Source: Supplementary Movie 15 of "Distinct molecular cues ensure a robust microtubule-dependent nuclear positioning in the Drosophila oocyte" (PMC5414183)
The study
The authors film living, dissected Drosophila egg chambers in culture at about stages 6 to 7 of oogenesis, and use laser ablation, drugs and genetics to ask what role microtubules and associated factors play in positioning the oocyte nucleus.

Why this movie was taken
It is part of the tests of centrosome function. Transcripts of asl (Asterless, needed for centriole formation and centrosome biogenesis) are knocked down by RNAi in the female germline to deplete centrosomes from the oocyte. EB1-GFP, a protein that binds microtubule plus ends, is the only marker named; according to the caption it is what reveals the nucleus. There is no separate nuclear, membrane or centrosome marker. Single panel, one channel in greyscale. The printed clock runs from 0 to 200 min; the frame interval for this movie is not stated, and no scale bar is visible in the first and last frames. No untreated control is shown alongside.

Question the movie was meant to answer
When centrosomes are depleted, what does the oocyte nucleus do over time, in position, path and speed?

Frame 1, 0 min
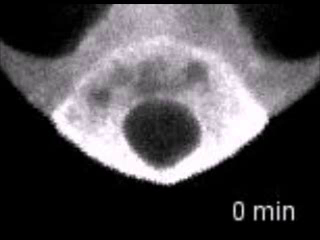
The oocyte lies at the posterior end of the egg chamber, joined to nurse cells that feed it; two large EB1-poor areas anterior to it are probably nurse-cell nuclei. The surrounding follicle cells are unseen, presumably because EB1-GFP is expressed only in the germline. In wild type at stages 6 to 7, a signal from the posterior follicle cells sets off migration: the oocyte nucleus, by then roughly central, travels to the junction of the anterior and lateral membranes, where its off-centre position sets the dorsal side [PMC10814754]. Earlier work proposed that microtubules growing from centrosomes behind the nucleus push it forward. Depleting Asl tests whether that migration needs centrosomes.

The nucleus has not yet migrated: it excludes EB1-GFP and sits near the midline, close to the posterior cortex. Its posterior side bulges into a taper that follows the cell's pointed end, whereas the untreated migrating nucleus in Supplementary Movie 1 is dented there. EB1-GFP is far richer in the oocyte than in nurse-cell cytoplasm, and strongest behind and beside the nucleus. That fits abundant microtubule growth there despite the knockdown, but the signal is saturated and no individual comets resolve, so soluble EB1 may contribute. The smaller EB1-poor patches anterior to the nucleus are probably organelles or vesicles. Centrosome loss itself cannot be verified here.

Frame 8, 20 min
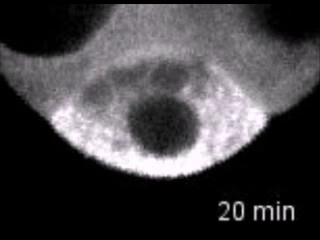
The nucleus has not yet clearly set out; it and the oocyte have mainly changed shape. By 10 min the oocyte's pointed posterior end had blunted into a smooth curve, and by 20 min the tapered nucleus is nearly round. The nucleus was probably moulded by the narrow posterior space and relaxed once that space widened, though a change in microtubule forces around it could contribute. The posterior cortex and the nucleus have shifted forward by similar amounts, and the gap between them has widened only slightly, so there is little migration relative to the cell. A nurse-cell nucleus also shows a smaller profile, so a tilt or focus shift may account for part of this.

EB1-GFP still forms a dense crescent behind the nucleus, which is where pushing microtubules would be expected. Elsewhere it has dimmed and become mottled, possibly through microtubule redistribution, but bleaching or the same focus shift could do this. The EB1-poor bodies anterior to the nucleus have rearranged, so the cytoplasm remains mobile.

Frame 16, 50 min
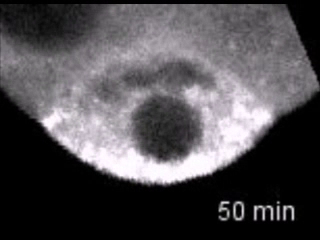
The nucleus is still waiting near the posterior: it has moved with the oocyte rather than through it. Nucleus and posterior cortex have both drifted slightly back, and the gap between them is almost unchanged, which supports reading their earlier joint forward shift as movement of the cell or focal plane. A lag this long does not show that Asl depletion blocks migration, because the nucleus may not yet have begun to move. It has stayed round, so its relaxation has lasted.

EB1-GFP remains densest behind the nucleus, so an EB1-rich crescent alone has not produced a net advance; any pushing may be too weak or balanced by resistance ahead. By 40 min the separate EB1-poor bodies between the nucleus and anterior margin had merged into an arc, which is lumpy again by 50 min. They are probably regrouping organelles or vesicles. EB1-GFP looks clumpier at the oocyte's lateral corners, but softer edges on both oocyte and nurse-cell nuclei suggest a focus change, so microtubule reorganisation is uncertain.

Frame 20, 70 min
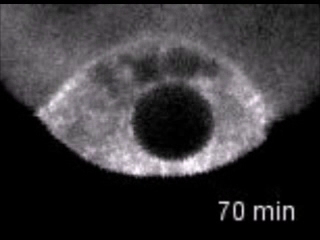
The nucleus still has not migrated anteriorly. Its centre keeps nearly the same distance from the posterior cortex, while the EB1-GFP layer behind it has thinned by roughly a quarter as the nuclear profile widened. The posterior cortex has flattened and shifted forward, carrying the nucleus with it. The nucleus now lies farther off the oocyte's midline, about a quarter of its diameter against a tenth at 50 min, in two similar steps. In the first the nucleus itself shifts; in the second mainly the cell outline does, so this could be an early sideways drift, reshaping of the cell or a tilt of the egg chamber. The nuclear profile is also sharper and darker, while the neighbouring nurse-cell nucleus has left view, so the optical plane probably now cuts closer to the nucleus's middle; swelling need not be invoked.

EB1-GFP has dimmed in both oocyte and nurse cells, pointing to bleaching or a focus change. The posterior layer is still its brightest region, yet the oocyte's anterolateral margins now stand out from the adjacent cytoplasm. This may reflect microtubule growth near that cortex, or a band that saturation and blur hid before, so it is weak evidence for reorganisation. The anterior EB1-poor bodies were distinct again by 60 min, so their earlier apparent merging was probably blur.

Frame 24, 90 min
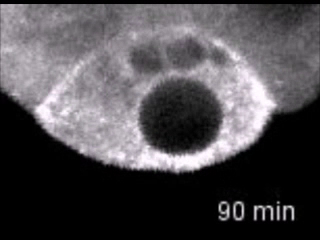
The nucleus is still held near the posterior. It has shifted slightly anteriorly and sideways, but the posterior cortex moved forward by almost the same amount, so the EB1-rich gap behind the nucleus is unchanged. The oocyte has also widened slightly, and its nearer lateral corner moved outward with the nucleus, leaving their separation nearly constant. Most of the sideways shift is therefore movement or reshaping of the cell, or a tilt, with little migration through the cytoplasm.

EB1-GFP brightened abruptly by 80 min in the oocyte, the nurse cells and even the nuclear interior, pointing to a focus or intensity change; the earlier dimming was therefore not simply bleaching. The oocyte's lateral corners and anterolateral cortex still stand out, more strongly on the side nearer the nucleus, while the posterior crescent is again intense. Microtubule plus ends are probably abundant in both regions, but any balance of forces between them is a guess. One EB1-poor body on the side farther from the nucleus has faded, perhaps by leaving the plane.

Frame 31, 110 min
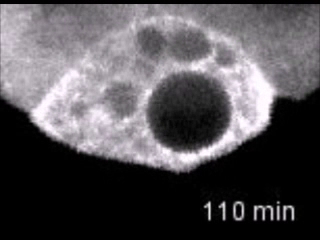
The nucleus is beginning to shift sideways within the oocyte, still without clear migration to the anterior margin. It moves by about a tenth of its diameter toward the nearer lateral cortex, which does not move outward with it this time, so the cytoplasm between them narrows. It also edges forward, mostly by 100 min, but the anterior margin bulges forward more. The gap directly behind it hardly changes, while the gap to the nearer posterolateral cortex narrows by about a quarter: the nucleus is closing on that cortex. In untreated oocytes one normal route is to meet the lateral membrane and slide along it [PMC10814754]. This is a better candidate for movement through the cell than the earlier drifts, though a small tilt could still contribute.

The posterior cortex has become angular, with the EB1-rich layer densest between the nucleus and the nearer posterolateral cortex. Thick EB1-GFP bands now line both anterolateral margins, strengthening the case for abundant microtubule ends near that cortex. They do not show that the network has reversed polarity, which in earlier work was not seen before migration [PMC10814754], nor which forces move the nucleus. EB1-poor bodies appear on its farther side by 100 min, probably moving into the plane; EB1-rich cytoplasm surrounds them.

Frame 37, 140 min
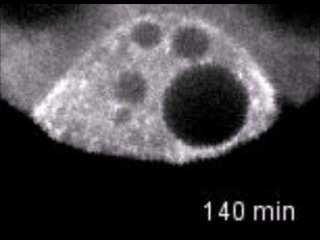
The nucleus is now migrating through the oocyte, heading for the nearer anterolateral corner. It advances at every 10-min step and covers about a fifth of its diameter in 30 min, while both lateral corners stay nearly fixed and its profile keeps its size. That makes a tilt or focus shift an unlikely explanation and strengthens the earlier hint of movement. The cytoplasm between it and the anterolateral margin has narrowed to roughly half. Its path hugs the posterolateral cortex: the EB1-rich layer behind has thinned, partly because the posterior cortex moved forward too.

If the knockdown worked, migration can start without a full complement of centrosomes. EB1-GFP still marks both anterolateral margins, so the remaining microtubules probably supply the force. The trailing side shows no dense EB1 cap, but this cannot separate pushing from cortical pulling. A small EB1-poor body in the nucleus's path is gone by 130 min, perhaps displaced or out of plane.

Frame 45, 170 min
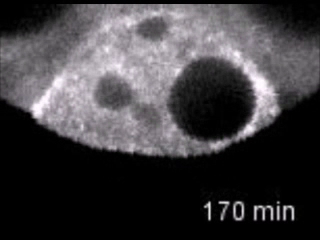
The nucleus is still migrating toward the nearer anterolateral corner, but it has moved in a step rather than steadily. It barely shifts until 150 min, advances about a tenth of its diameter forward and outward by 160 min, then stalls or slips back slightly by 170 min. The lateral corners and posterior cortex stay nearly fixed during the advance, so this is movement through the oocyte. It does not leave the cortex behind: the gap to the posterolateral cortex fails to widen and is narrower by 170 min. The nucleus is therefore sliding along that cortex into the corner, while the space ahead of it shrinks by more than a third. The pause may reflect fluctuating force or the resistance of cytoplasm squeezed against the margin.

EB1-GFP forms a dense band in the narrowing space between nucleus and anterolateral cortex, while the trailing cytoplasm has no lasting cap. Growing microtubules there could help pull the nucleus or merely be crowded by it; ablations in untreated oocytes favour pushing as the main force [PMC10814754]. The anterior EB1-poor bodies have rearranged and one has nearly vanished, but the anterior margin has blurred too, so a focus change may contribute.

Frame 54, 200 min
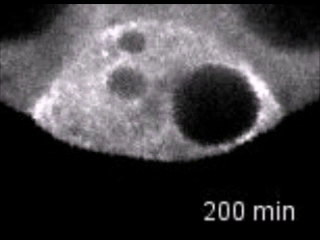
The nucleus has nearly stopped beside the anterolateral margin, and its last move is a small sideways one. It holds still until 180 min, then edges outward by less than a tenth of its diameter by 190 min and stays there. The lateral corner moves out by part of that distance, and nucleus and posterior cortex shift backward together, so there is no further forward advance through the oocyte. This fits a nucleus wedged between two cortices, where microtubule forces are probably balanced by resistance.

A thinner but still bright EB1-GFP band separates it from the anterolateral margin, so growing ends probably persist there, crowded or pulling. The EB1-poor bodies keep rearranging, so the cytoplasm remains mobile and the stop is not a general arrest.

Overall, after roughly 100 min of little migration, the nucleus took an off-centre position along the posterolateral cortex within about an hour. Centrosome depletion, if effective, did not prevent this; whether it caused the delay needs controls.

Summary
At stages 6 to 7, the oocyte nucleus normally travels to the junction of the anterior and lateral membranes, where it sets the dorsal side. Microtubules move it, mainly by pushing [PMC10814754]. Here the germline carries asl RNAi, and EB1-GFP outlines the nucleus by exclusion.

At 0 min the nucleus sits near the midline, tapered into the pointed posterior end, with EB1-GFP saturating the cortex behind it. By 20 min both shapes have rounded. Until about 90 min the nucleus stays close behind a similar posterior gap. It drifts off-midline after 50 min, but tilt or cell reshaping may explain part of that. EB1-GFP becomes prominent along both anterolateral margins from about 70 to 110 min, though saturation and blur may have hidden it earlier.

Between 100 and 140 min the nucleus moves convincingly along the posterolateral cortex toward one corner. It pauses, steps forward and outward by 160 min, and makes a last small move by 190 min. At 200 min it lies wedged between the anterolateral and posterolateral cortices, with EB1-rich cytoplasm still beside it.

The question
Largely answered for position and path. The nucleus still reaches its normal kind of destination, the anterior-lateral corner (compare 0, 90, 140 and 200 min). It slides along the posterolateral cortex, a route untreated oocytes also use. Its centre lies roughly 0.3 nuclear diameters from the midline at 90 min, 0.6 at 140 min and 0.7 at 200 min. It covers about 0.4 diameters from 100 to 160 min, then nearly stops; the untreated nucleus in Supplementary Movie 1 covers nearly 0.6 in an hour. One oocyte each proves nothing, but published work also reports slower migration and altered paths without centrosomes [PMC10814754]. Absolute speed needs a scale bar.

If the knockdown worked, centrosomes are dispensable for this migration. The movie cannot confirm their loss or show that the early lag is abnormal. One plane also limits the answer.

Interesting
1. The nucleus never shows a posterior dent here, whereas the untreated nucleus in Supplementary Movie 1 is dented there throughout, by 6 to 10% of its diameter, and a mud-RNAi nucleus is dented at the start. Focused pushing from a centrosome cluster may make the dent, leaving a more diffuse push here. The difference is clear, its cause is not, and one plane could miss a dent. Test: image the nuclear envelope and centrosomes in 3D, with and without asl RNAi.

2. EB1-GFP lines both anterolateral margins, yet the nucleus goes to the side it had already drifted toward. A small initial offset may bias the choice. Confidence is low. Test: score early offset against final side in many oocytes, or ablate one EB1-rich margin.

3. The posterior cortex flattens mostly by 70 min, before clear migration, becomes angular at 100 to 110 min, then flattens again by 130 min. Cell shape may redirect the nucleus, though tilt may contribute. Test: image in 3D with membrane and nuclear markers, and perturb actomyosin.

